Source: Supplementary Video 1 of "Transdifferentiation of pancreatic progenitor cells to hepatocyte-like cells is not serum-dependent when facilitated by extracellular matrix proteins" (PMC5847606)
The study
The authors culture AR42J-B13 cells, a clonal rat pancreatic progenitor line, in a differentiation medium meant to convert them to hepatocyte-like cells. The medium contains dexamethasone, oncostatin M, HGF, FGF-2, insulin-transferrin-selenium and nicotinamide. They compare cultures with and without fetal bovine serum, on plastic, fibronectin or laminin.

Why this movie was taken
It follows living cells of one condition, differentiation medium without serum on laminin, to complement still images. It is a single greyscale transmitted-light view with no fluorescent marker or genetic label. The methods state one image every 30 min at the same X, Y and Z position for four days, on a Nikon A1+ microscope with a stage-top incubator. No clock or scale bar is visible in the first and last frames, so exact times and magnification are unsure; it is also unsure how soon after seeding or medium change filming began. The file repeats many frames.

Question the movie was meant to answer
Does the appearance of the cells (size, shape, spreading, arrangement) change over time in serum-free differentiation medium on laminin, and if so, when and how?

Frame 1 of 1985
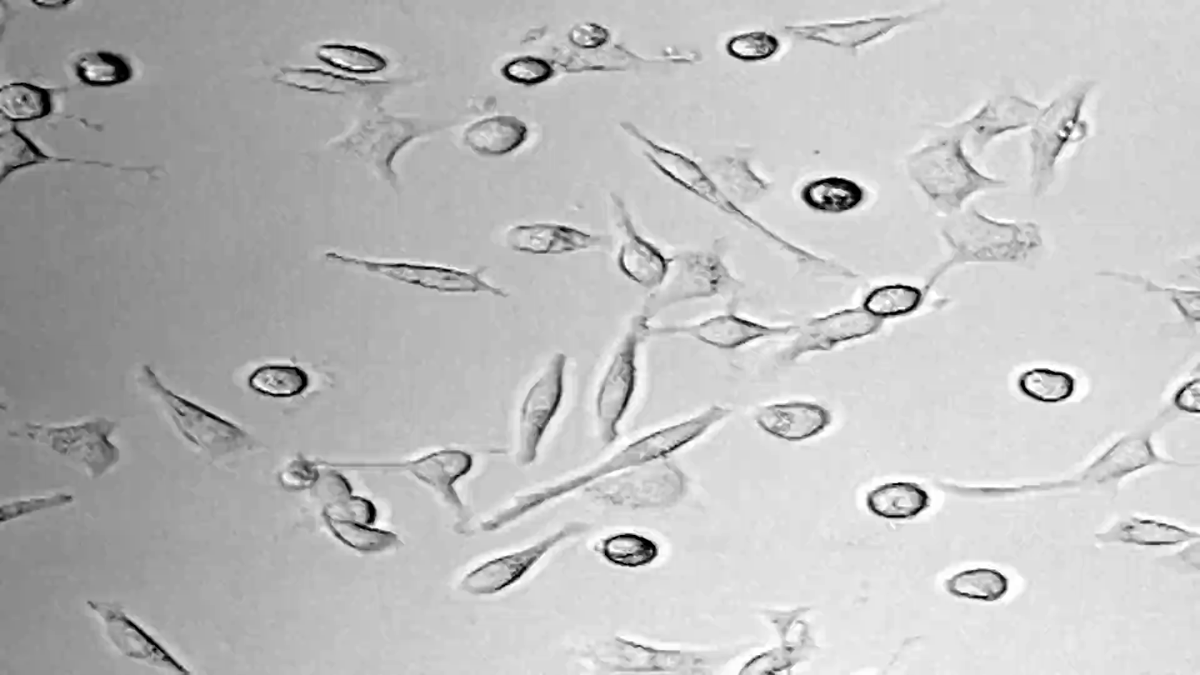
These are AR42J-B13 cells, a clonal rat pancreatic line that can be pushed toward a hepatocyte-like fate. In earlier work, dexamethasone acts through the glucocorticoid receptor to induce C/EBPβ, which drives liver genes while exocrine pancreatic character is lost; oncostatin M signals through gp130 and STAT3, and HGF through Met, a receptor that also promotes spreading and motility. Without serum, the cells lack its mitogens and its adhesive proteins fibronectin and vitronectin, so laminin, bound mainly through integrins, is probably their chief foothold. The movie asks whether these cues reshape the cells over days; with no marker, it can show form and behaviour but not liver identity.

At the start the population is sparse and mixed, so most cells have free substrate around them and only a few touch. Many cells are already polarised spindles with long, thin processes, some reaching a neighbour, and several have flattened into thin, low-contrast sheets, so adhesion is well under way. Others remain rounded and refractile, standing tall on weak attachments; they may be late to spread, preparing to divide, or dying, and one frame cannot separate these. The round cells all look oval along the same axis, suggesting a stretched image rather than cell alignment.

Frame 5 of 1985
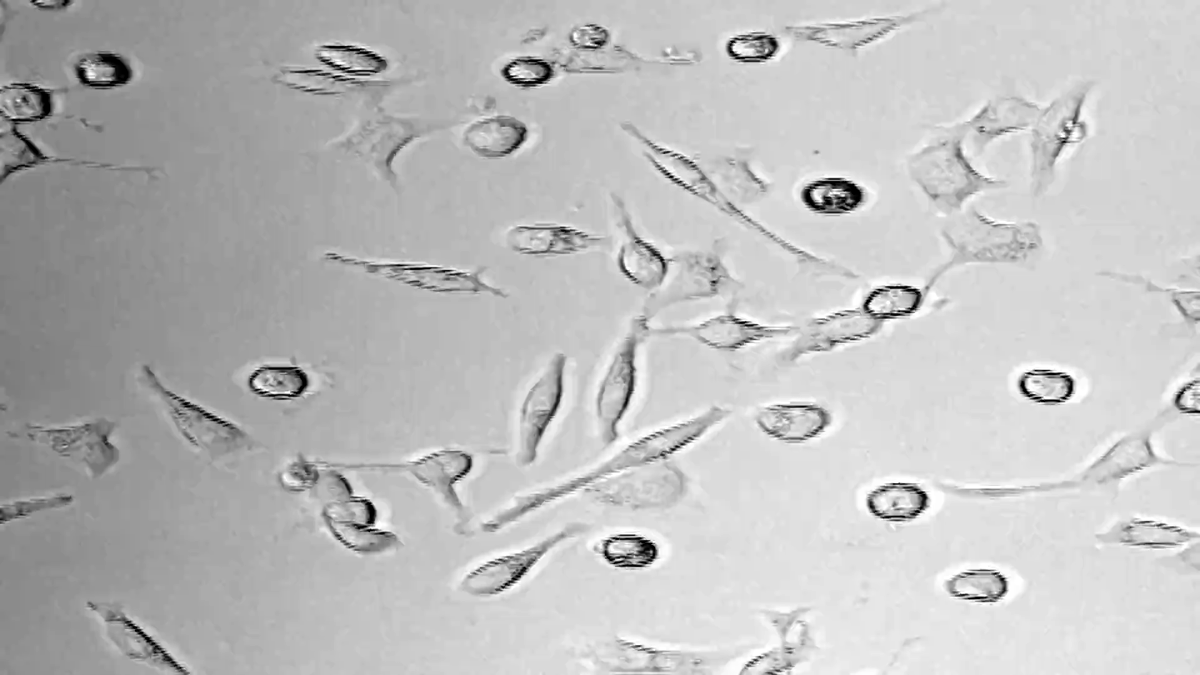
The cells have not visibly changed: each spindle, flattened sheet and rounded cell keeps its place and outline, and the thin processes between neighbours neither extend nor retract. The comb-like serration along cell edges is video interlacing, not ruffling or blebbing of the membrane.

Because the file repeats frames, this is probably the same exposure, or nearly so, shown again. The stillness therefore cannot be read as slow motility or firm adhesion on laminin, and it does not help decide whether the rounded cells are spreading, dividing or dying.

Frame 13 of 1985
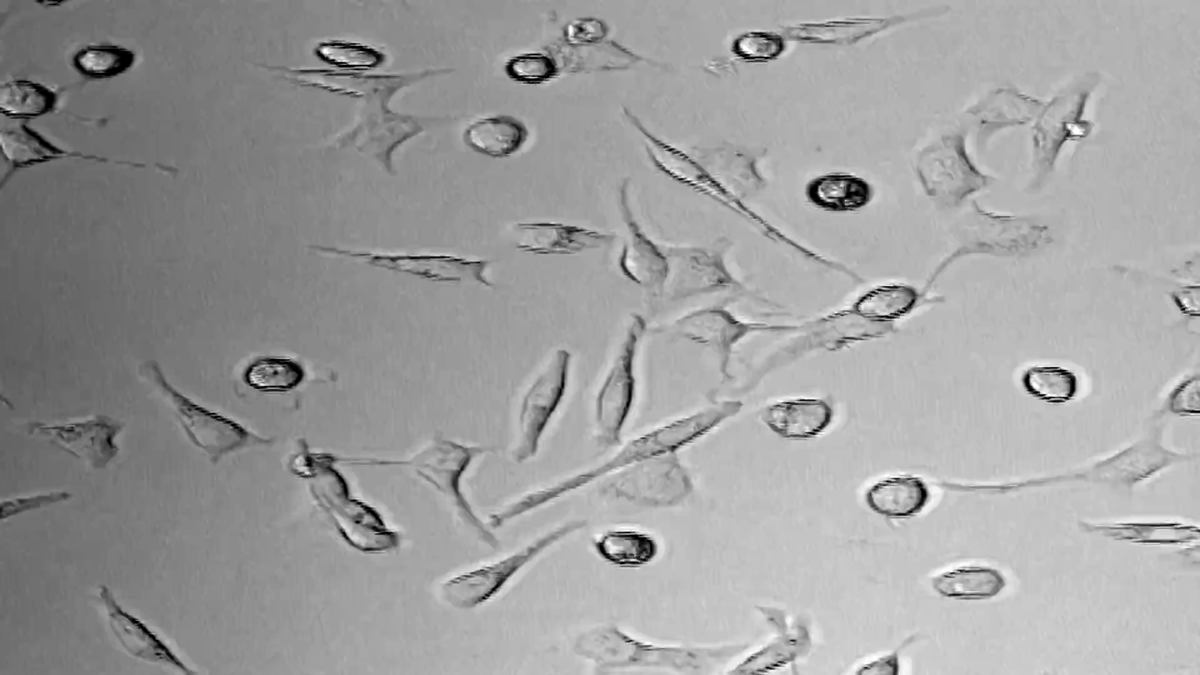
Attached cells are actively remodelling their edges and spreading on laminin. In the central group, the cell strung between two neighbours flattens, grows more angular and puts out a new thin process, while the cell beside it spreads a broad, faint sheet into open substrate. Elsewhere a compact cell becomes triangular as its trailing process lengthens, and a clump of bulging cells settles into a narrower column. Probably Rac- and Arp2/3-driven actin protrusions are being anchored by new integrin–laminin adhesions, with HGF or FGF-2 possibly encouraging them; the movie cannot separate these inputs.

Most rounded cells stay round and nearly in place, and none visibly divides, so their fate remains open. The change arrives as one jump after identical frames, so the earlier stillness was a repeated exposure. This is a single imaging step, 30 minutes at the stated rate, fast enough for cytoskeletal remodelling but not evidence of a fate change.

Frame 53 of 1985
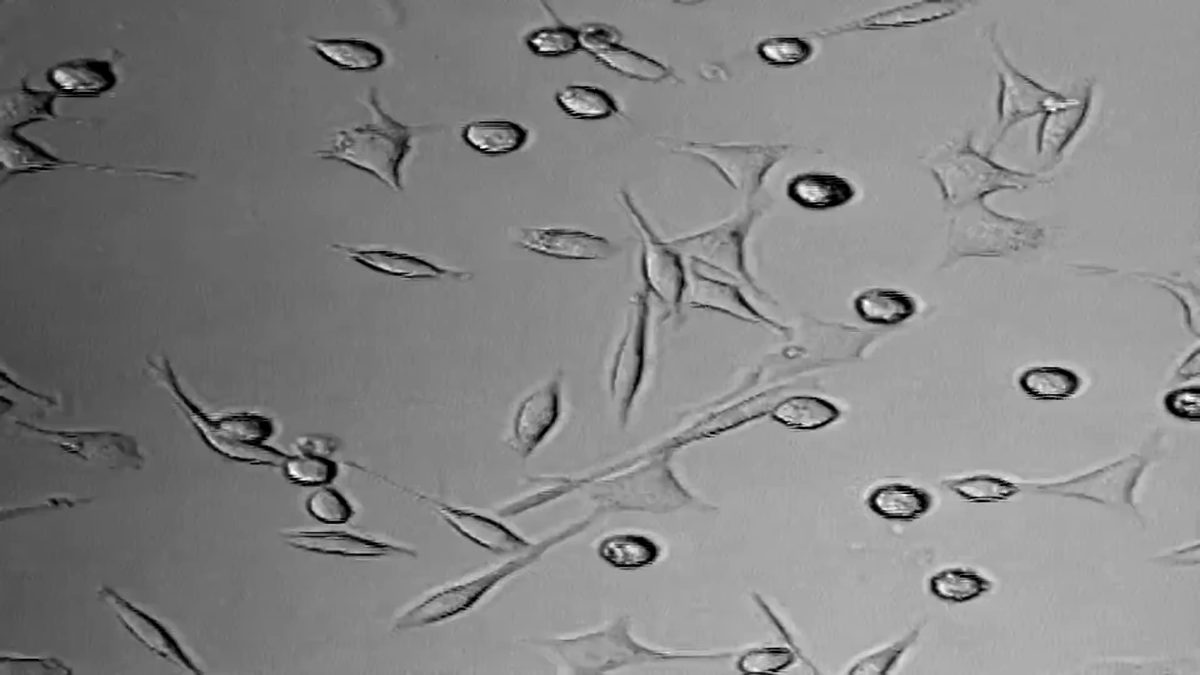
The attached cells are now migrating and switching between spread and compact forms, so early spreading on laminin is reversible. Above the central group, a long spindle withdraws its process and then leaves its place; the compact cell with a thin tail just beyond is probably the same cell, contracted. Its flat neighbour becomes triangular and reaches the central group. Near the right edge, another spindle travels inward along a neighbour's long process, which may guide it. Actin-driven protrusion at the front and myosin-driven retraction behind, with integrin adhesions turning over, would explain this, probably over about two hours.

The bulging clump separates into individual spread cells, several of which round up again. A nearby rounded cell flattens, then compacts against a spindle, showing that a round form need not mean death. The adjacent round pair could be daughters, but no cleavage is visible. Many other rounded cells barely move, so the population remains mixed, with no consistent shift towards hepatocyte-like form.

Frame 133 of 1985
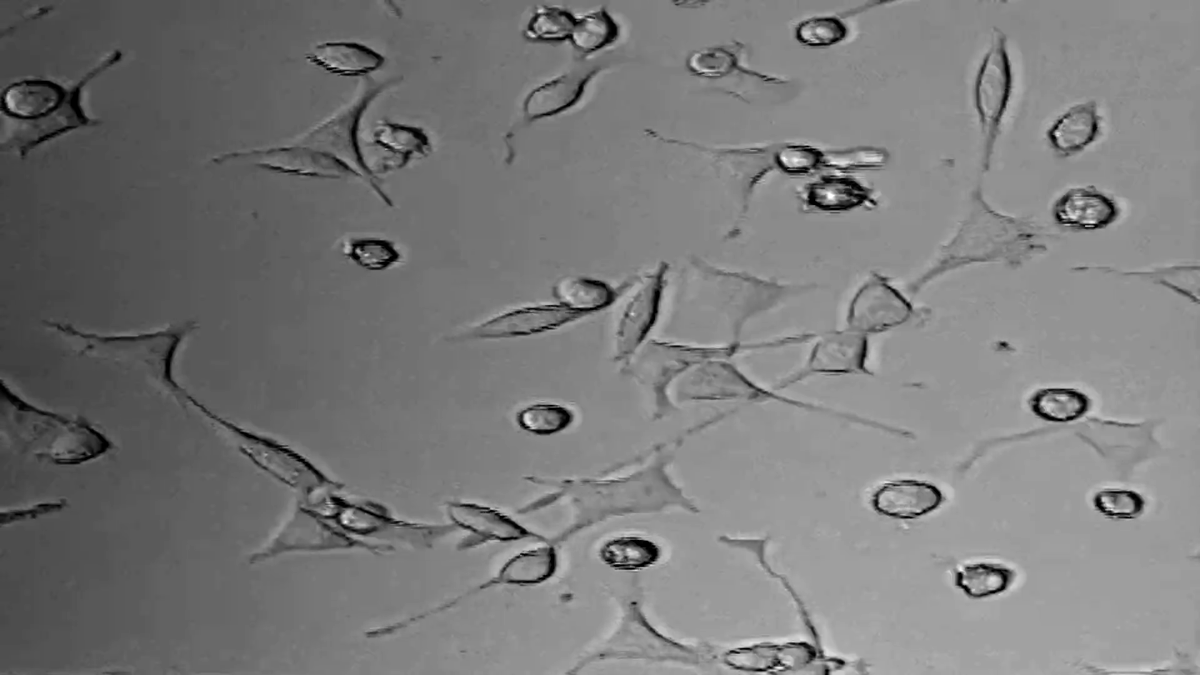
The attached cells are assembling into loose chains while individual cells keep alternating between spread and round forms. On the left, a compact cell fans out and becomes the end of a line of cells and thin processes that now runs through the former clump to the lower spindles. Nearer the central group, a long-rounded cell stays put until its flat neighbour's process reaches it, then turns angular and joins its neighbours. Contact may aid its spreading, but the timing could be coincidence. That cell, at least, was alive and late to adhere.

One isolated spindle on the left rounds, elongates and rounds again more than once, probably as actomyosin tension and turnover of integrin–laminin adhesions shift in balance. Above the central group, the dark rounded cell grows knobbly, with bright material beside it. Apoptotic blebbing is likely, perhaps from serum withdrawal, though mitotic blebbing or debris remains possible. Over roughly four hours, these cells show no lasting shift towards a hepatocyte-like form.

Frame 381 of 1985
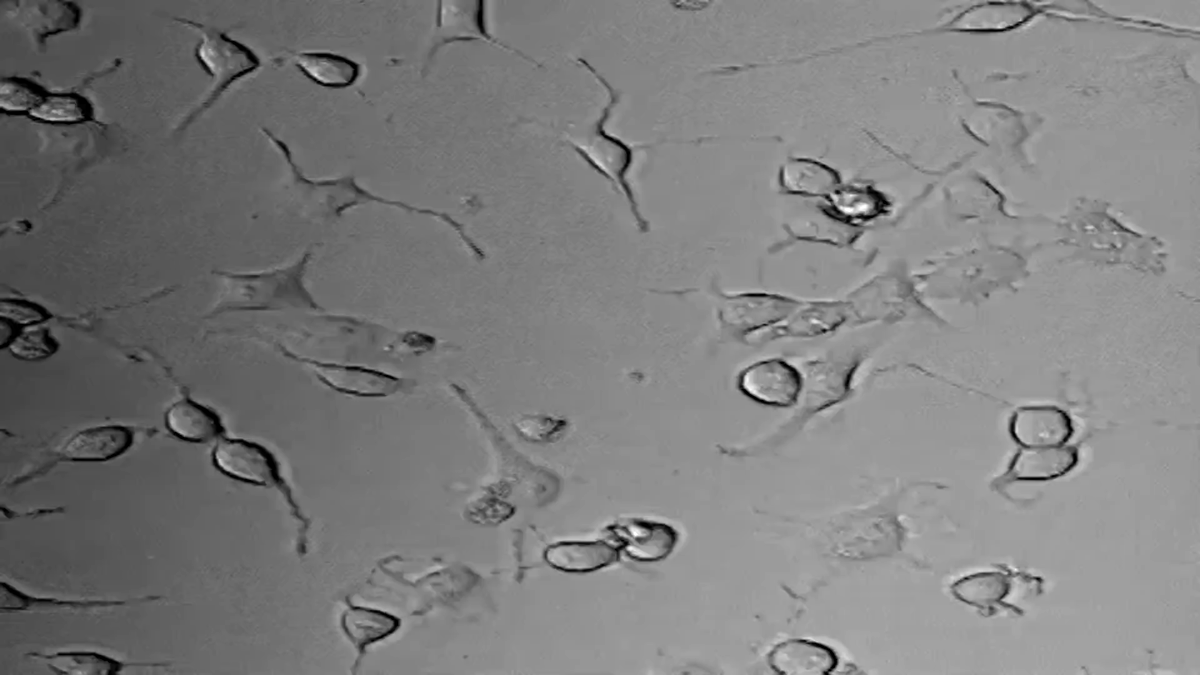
Some cells now settle into a broad, flat form and keep it, while others go on moving and changing shape. Right of centre, a large, smooth round cell that had barely moved flattens where it sits over roughly four hours, then remains a thin, granular sheet with fine radial spikes for about eight more. Two other flat, granular cells on that side stay nearly in place. Probably integrin–laminin adhesions around their edges now hold against contraction. In earlier work B13 cells flatten and enlarge as they convert, but adhesion alone could explain this.

The lower-left chain breaks apart, and the central sheet rounds up before becoming angular again, so contacts and spreading remain reversible elsewhere. A round cell below the central group shrinks and turns granular, probably dying. The dark cell stays knobbly for about twelve hours without dividing, making mitotic blebbing unlikely, and nearby cells gather against it. No division is clear; touching pairs may simply have met.

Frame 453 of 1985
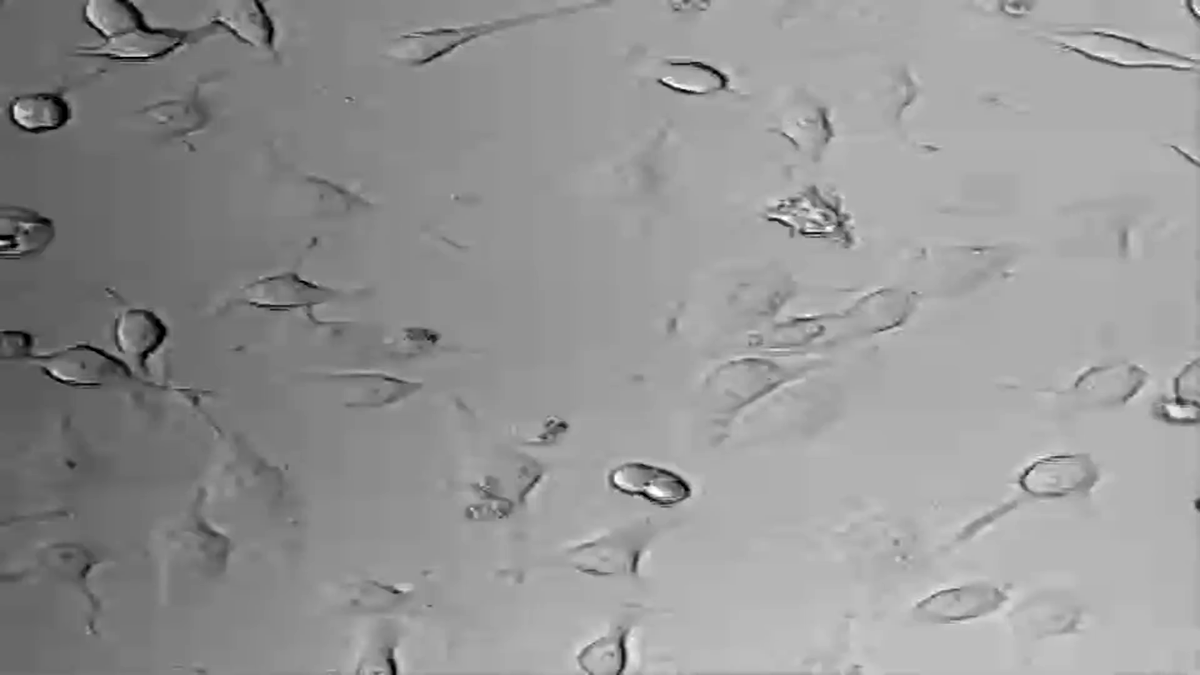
More cells now adhere firmly enough to flatten. In the central group, the large round cell becomes a broad, thin sheet within about an hour and stays spread for the next two, while an angular cell above it also flattens. Among the lower-left cells, several compact bodies widen over the last hour or two. Integrin–laminin adhesions are probably maturing, allowing actin to spread each cell against cortical tension. Flattening is not universal: the group's elongated cell first compacts, then broadens. The image is blurrier at the end, so fainter edges alone do not mean thinner cells.

The touching pair at right separates as one partner spreads and crawls away, so contact there is transient. The dark knobbly cell, which a neighbour had pressed against, collapses into a ragged, granular patch, favouring death, though late spreading is possible. Below the central group, the bright lobed body stays rounded for over three hours, which is long for ordinary cytokinesis; a vacuole or engulfed cell could also explain it.

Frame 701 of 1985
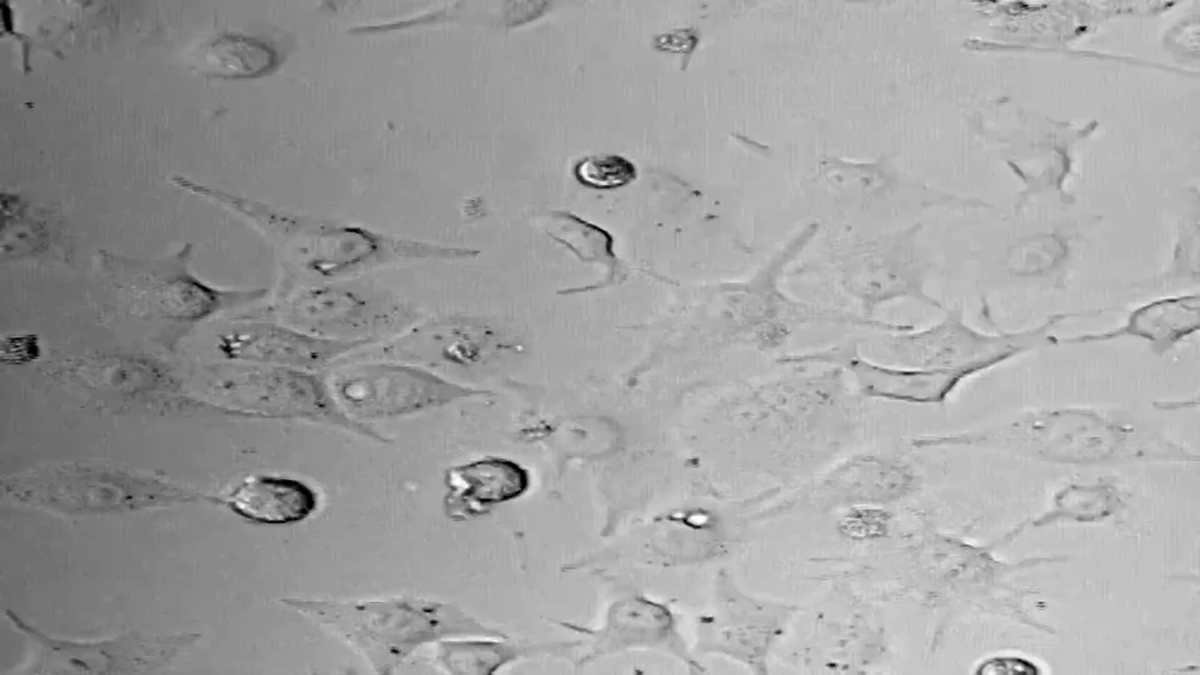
The population now shifts towards a flatter, larger form: over roughly twelve hours many compact cells become thin sheets with visible nuclei and nucleoli, although sharper focus exaggerates the contrast with the blurred start. The spiky cell at lower right holds its place, so its laminin adhesions are probably durable, but the broad central sheet draws up into a ball and re-spreads within about an hour, so even well-spread cells can release laminin and rebind it quickly. Enlargement fits B13 conversion in earlier work (PMC6148409), but spreading alone could explain it.

Cells also probably divide without serum. At left, a flat cell rounds about six hours into this stretch, becomes two lobes an hour later, and two flat cells lie in its place within about two more hours. In the last hour, two other cells nearby that had long been flat round up where they sit; mitotic rounding is plausible, dying possible. Material beside one was there earlier, so it need not be blebbing. Dark granules and bright vacuoles, perhaps lysosomes, lipid or engulfed debris, appear in several left-hand cells.

The dark knobbly cell recompacts and then flattens, weakening my reading of death. The bright lobed body shatters into granular fragments early and is gone one step later, which favours death.

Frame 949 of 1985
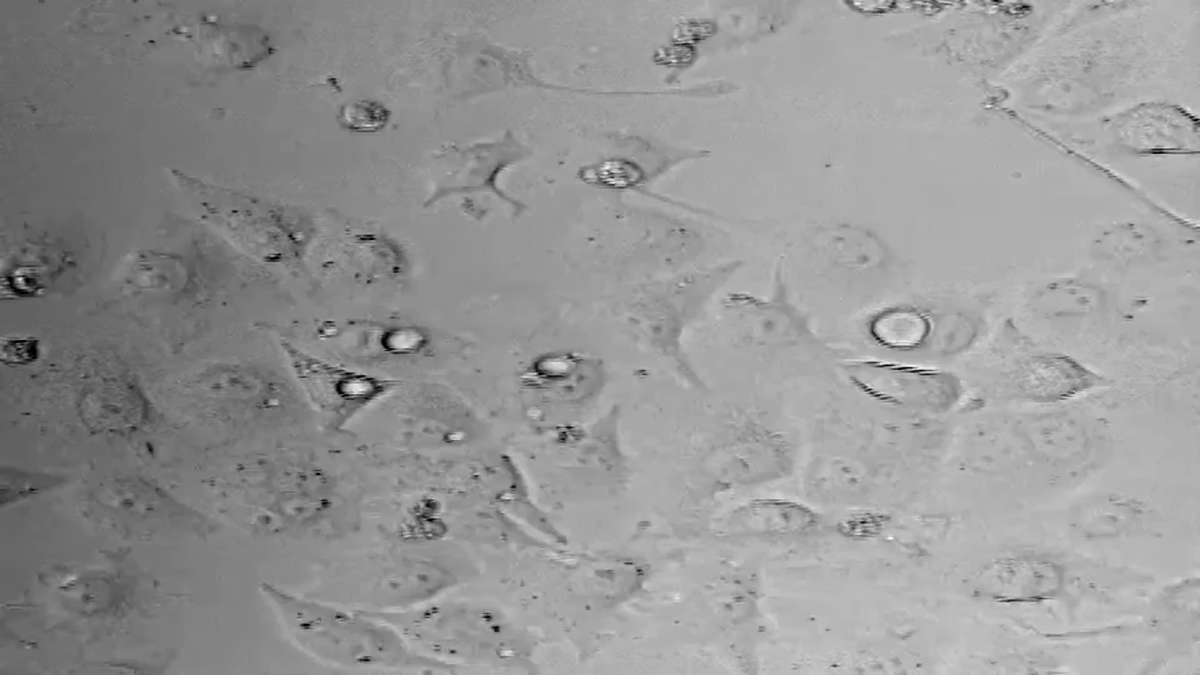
Cells divide repeatedly without serum and add to the layer as they re-spread. At lower left a flat cell, and at upper left a long spindle, thicken, show a cleft between two lobes about half an hour later, and are replaced by two flat cells of similar size within about another hour. A central cell and one of the two rounded left-hand cells also give way to pairs, and a vacuolated left-hand cell probably does. HGF, FGF-2 or insulin may sustain this cycling. In earlier work B-13 cells stop proliferating as glucocorticoid converts them (PMC4782989), so these cells had probably not completed conversion.

Cytokinesis may sometimes fail. The other rounded left-hand cell turns ragged and re-spreads as one broad sheet in which two or more ringed nuclei then lie, and at right a two-lobed cell flattens into two granular patches whose borders merge, leaving two nuclei side by side. B13 cells treated with dexamethasone and oncostatin M include binucleate cells (PMC6148409), though overlapping sisters could look alike.

Division and spreading together crowd the left and centre into a patchy layer of flat, granular cells with clear nuclei. Several flat cells also carry large bright vacuoles that shrink and swell over hours, while one at right grows late. Macropinosomes or enlarged endosomes or lysosomes are plausible; stable lipid drops would fluctuate less, though focus contributes. Knobbly clusters near the top stay unspread, probably dying cells or debris.

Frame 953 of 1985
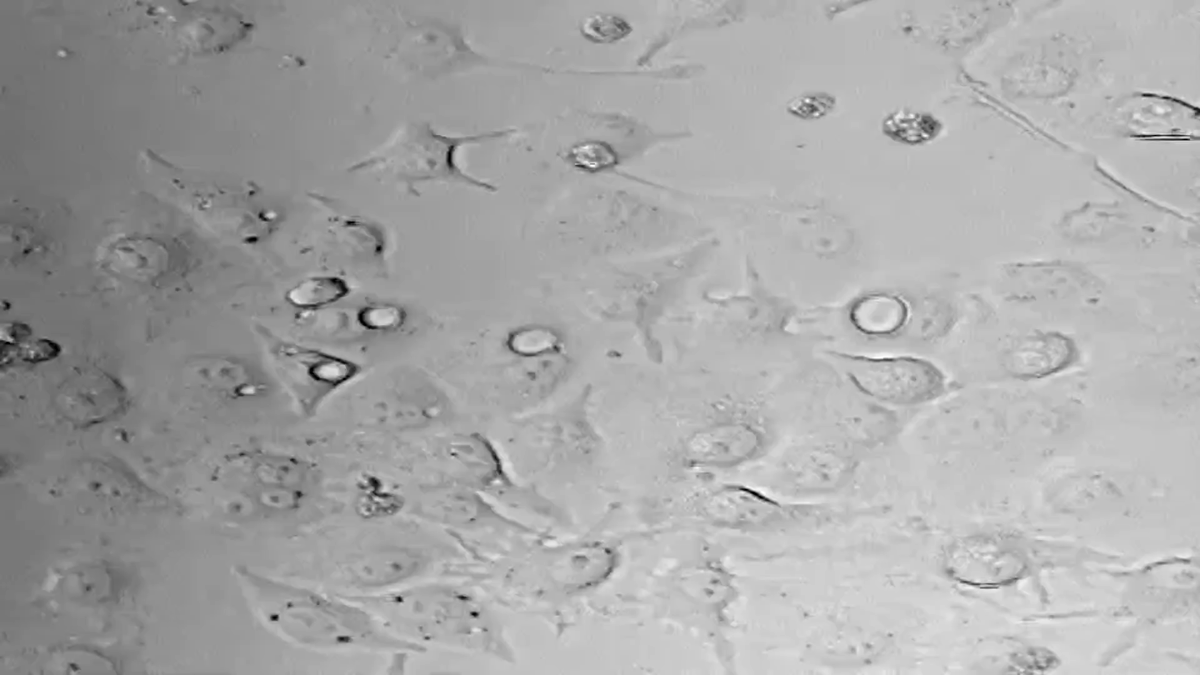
Living cells hold their laminin footing while dead or dying ones come loose. The flat cells shift together with the whole field, a stage or dish movement, but the knobbly clusters near the top leave their places, and granular round bodies now lie elsewhere. The isolated round cell at upper left is also gone. Probably these bodies lack firm integrin adhesions, and a medium change may have dislodged them; one stays fixed to a spindle, so some are stuck to or engulfed by neighbours.

Attached cells still reshape: the star-shaped cell above the left-hand group broadens and extends its arms, while an angular cell at right rounds its body. Among the vacuoles, the central one widens and a small one to its left shrinks, fitting fluid exchange better than stable lipid, although sharper focus contributes. A bright oval body appearing beside the left-hand vacuolated cells could be another vacuole or a rounded cell. No division is visible.

